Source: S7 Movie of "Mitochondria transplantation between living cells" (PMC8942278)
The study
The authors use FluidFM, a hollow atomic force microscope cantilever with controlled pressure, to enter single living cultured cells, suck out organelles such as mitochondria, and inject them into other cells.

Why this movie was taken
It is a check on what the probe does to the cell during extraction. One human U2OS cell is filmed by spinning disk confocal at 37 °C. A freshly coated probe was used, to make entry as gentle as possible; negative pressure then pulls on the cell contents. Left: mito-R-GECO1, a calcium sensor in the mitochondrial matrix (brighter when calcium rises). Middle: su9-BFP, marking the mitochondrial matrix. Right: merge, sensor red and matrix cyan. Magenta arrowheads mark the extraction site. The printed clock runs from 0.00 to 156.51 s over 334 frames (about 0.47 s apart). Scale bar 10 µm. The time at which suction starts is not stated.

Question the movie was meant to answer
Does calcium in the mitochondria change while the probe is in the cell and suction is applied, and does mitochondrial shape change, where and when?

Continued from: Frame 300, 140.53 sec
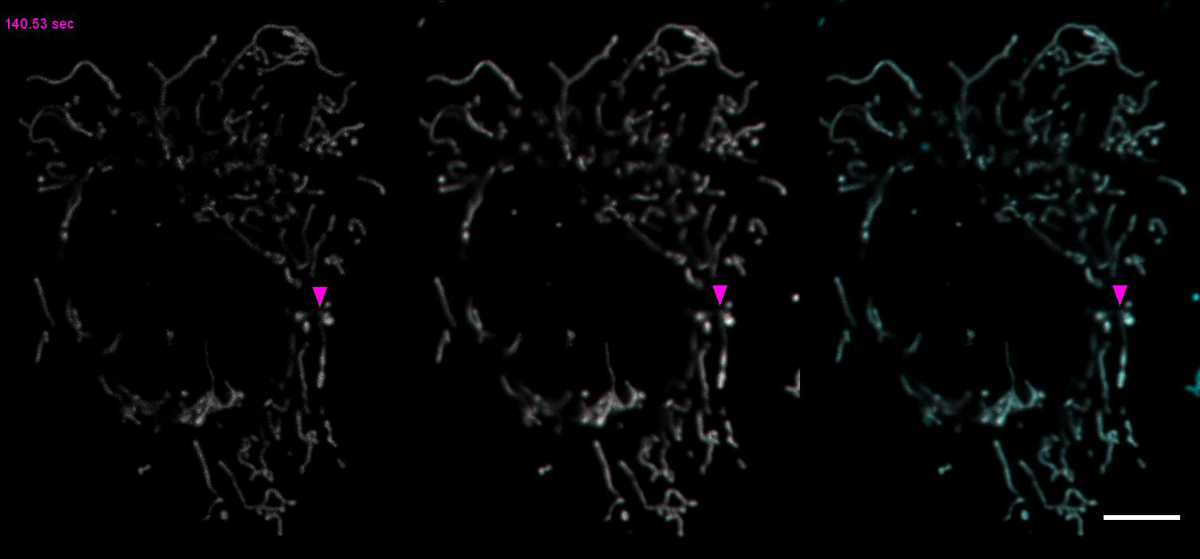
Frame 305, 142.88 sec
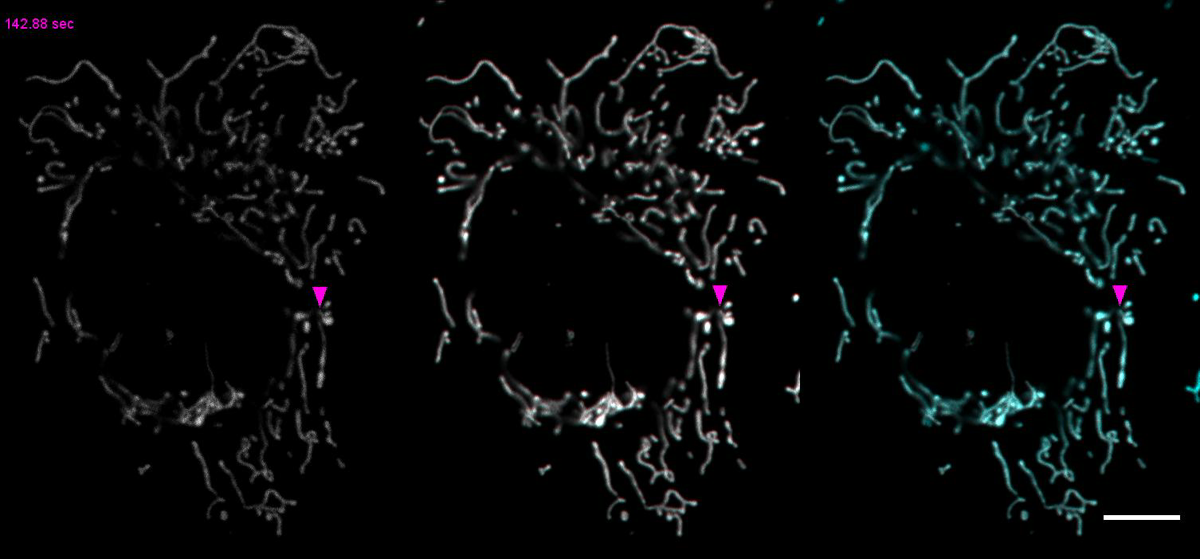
The mitochondria mostly come back into view rather than change, as two further steps return the cell toward the focal plane, at about 141 s and 142.9 s. The tubules above the nucleus sharpen, and a branched tubule with curled neighbours and a thin strand along the nuclear edge reappear where they were. Return in place this quickly is too fast for regrowth, which strengthens the view that they were defocused, not lost.

At the extraction site, the outer tubule is now an almost unbroken shaft from the spheres to its thick lower bead, about 11 µm. Its matrix was therefore probably never fully divided there, and tension seems to have eased. Below that bead, about 3 µm without matrix still separates it from two or three short lower pieces, so its lower half has probably been cut off. The inner tubule's upper end still lies clear of the oval left at the site, and the gap above the site stays open.

Mito-R-GECO1 rises by more than a third at the 141 s step, about as much as su9-BFP, while the spots within the nuclear outline do not gain in the sensor. Focus explains this better than calcium. At 142.88 s su9-BFP has stepped up again and the sensor not yet, the same one-frame lag as before, so the merge's shift toward the matrix marker does not mean calcium is leaving.

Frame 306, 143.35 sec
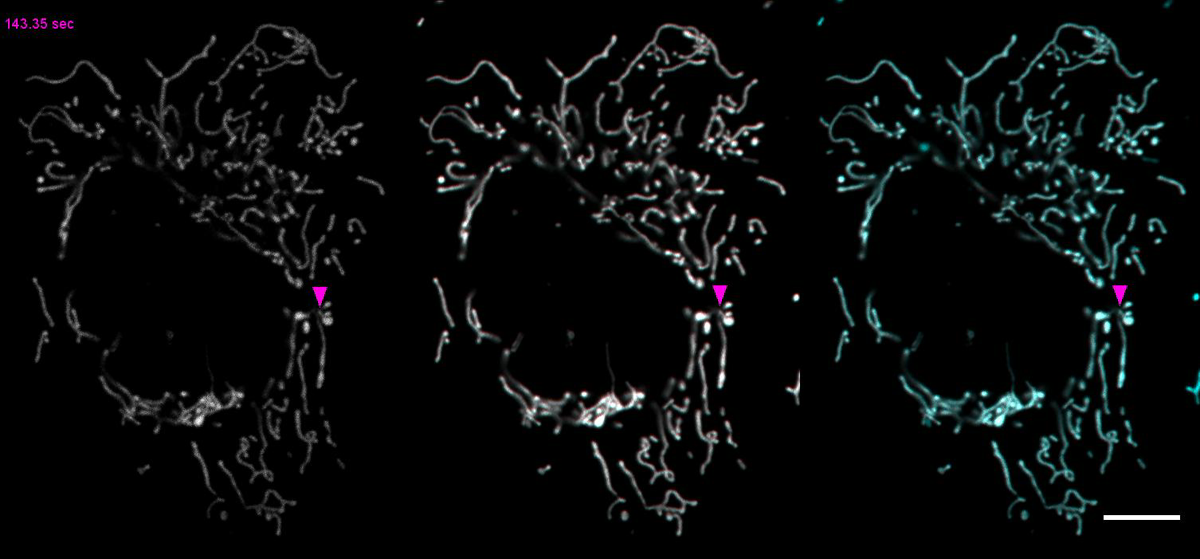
The cell settles into the focal plane, and the mitochondria beside the extraction site look the same as half a second ago, only sharper. The strand along the nuclear edge, a different tubule from the inner one, runs up to the bright nuclear-side sphere. It could already be followed there, more faintly, in the previous frame, so it did not grow or fuse just now. The earlier view that this sphere was cut off from the strand is therefore weakened, although overlap could mimic a join. The neighbouring oval stays separate from the inner tubule's upper end by roughly 2 µm, and the gap above the site and the one in the outer tubule remain open.

Tubules along the upper nuclear edge sharpen at the same moment, while a fine thread and small spots within the nuclear outline fade. These opposite changes fit a shift in focal height better than altered matrix content.

Mito-R-GECO1 now makes the step su9-BFP made one frame earlier, rising by about a quarter overall. It gains in the thick region around the nucleus and falls within the nuclear outline and at the lower periphery, so there is no evidence of new calcium uptake.

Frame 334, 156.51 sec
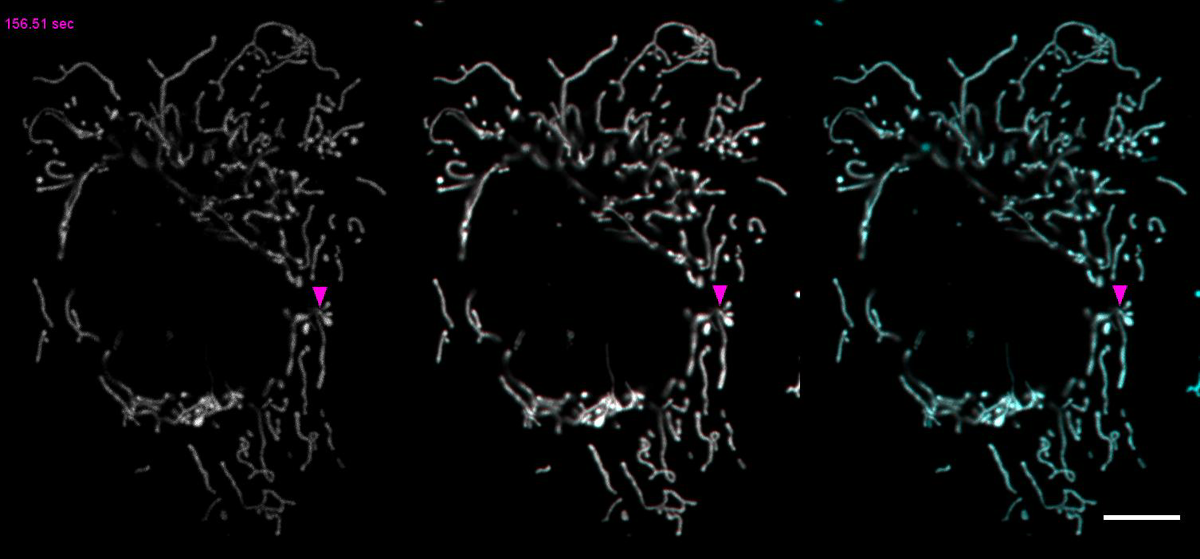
The mitochondria around the extraction site hold a partly recovered shape for the last 13 seconds. The outer tubule stays continuous from the site for about 11 µm, with a narrow neck still visible between its two former beads and the lower bead only slightly slimmer. This is expected where matrix has spread back along a tube that was pinched but never cut. Below it, the gap of about 3 µm and the short lower pieces persist in sharp focus, so the same tubule was probably divided there.

The far-side pieces fan out from the site as short, slightly elongated bodies rather than spheres. The strand along the nuclear edge stays joined to its bright end, supporting a real connection. The separate oval, the inner tubule's free end and the gap above the site persist, so repair is incomplete, and no mitochondrion is clearly seen entering the probe.

Mito-R-GECO1 stays level cell-wide, without a flash or wave, while su9-BFP fades by a few percent, as bleaching would produce. Apart from the early cell-wide rise at the start of imaging, and steps that followed focus, the sensor gives no sign of a calcium response to the local pearling. Distant tubules stay long and keep remodelling.

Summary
Mitochondria in this U2OS cell form tubules along and around the nucleus. Su9-BFP reports matrix shape; mito-R-GECO1 would brighten if they took up calcium. Until about 12 s the network only remodels. At about 12.7 s the tubules beside the extraction site step outward within half a second, probably as the probe indents or enters; from 33 to 41 s the outer one moves back fully, the inner one partly, and the outer tubule's upper end becomes lumpy. By 81 s the inner tubule has broken just below the site and pieces round up, probably under suction. By 94 s the strand along the nuclear edge has parted, and by 99 to 100.6 s the outer tubule is a row of beads out to about 19 µm. From about 110 s its upper 11 µm regains a continuous shaft, so the matrix there was probably pinched rather than divided; below that, a gap of about 3 µm lasts to the end. Distant tubules stay long. No mitochondrion is clearly seen entering the probe. The cell drifts slowly out of focus until 138 s, then returns in three steps (138.2, 141 and 142.9 s).

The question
Largely answered for this cell. Shape clearly changes, near the probe and along particular tubules: displacement at 12.7 s, convergence and rounding at 71–84 s, pearling at 94–101 s, partial recovery by 156.5 s. Calcium shows no flash, wave or local rise during these changes: the sensor, relative to the matrix marker, stays within about 7% near the site of its value elsewhere. The sensor's only rises are cell-wide. One, of about a sixth, comes in the first 1.5 s and is probably activation by light. The others, at 138–143 s, match the matrix marker's and follow focus. The sensor works in this cell: in the companion movie S8, a membrane disruption raises it relative to the matrix marker more than thirtyfold, starting at the probe and reaching the far side about 12 s later. A rise of a few percent could still be missed, and the unknown suction onset means pearling cannot be firmly tied to it.

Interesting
1. Pearling is reversible along one part of a tubule and not another. The upper outer tubule regains its shaft within about a minute, suggesting that its beads stayed joined by narrow necks, while the lower half stays cut off. Fairly sure of the matrix pattern; refusion could contribute, and outer membrane may still bridge the gap. Bleach one bead's matrix marker and watch for exchange, alongside an outer-membrane label, with timed suction and Drp1 loss to test for fission.

2. Neighbouring tubules fail differently. The inner tubule breaks once near the site by 81 s and then stays tubular; the outer one beads along almost its whole length nearly 20 s later. A tubule cut loose may no longer carry tension, while one still held pearls. The sequence is clear, its cause a guess. Cut a tubule with a laser near the probe before suction, and label microtubules and ER to test whether attachments matter too.

3. Two kinds of rounding occur in the same cell. Here a pulled tubule pearls without a calcium rise, and only locally; in S8 calcium floods the mitochondria first and the whole network then turns into spheres. Mechanical pull and calcium may be separate routes to similar shapes. Fairly sure of the contrast in these two recordings of one cell, not of the mechanism. Repeat both with external calcium removed or the uniporter blocked: local pearling should survive, cell-wide rounding should not.

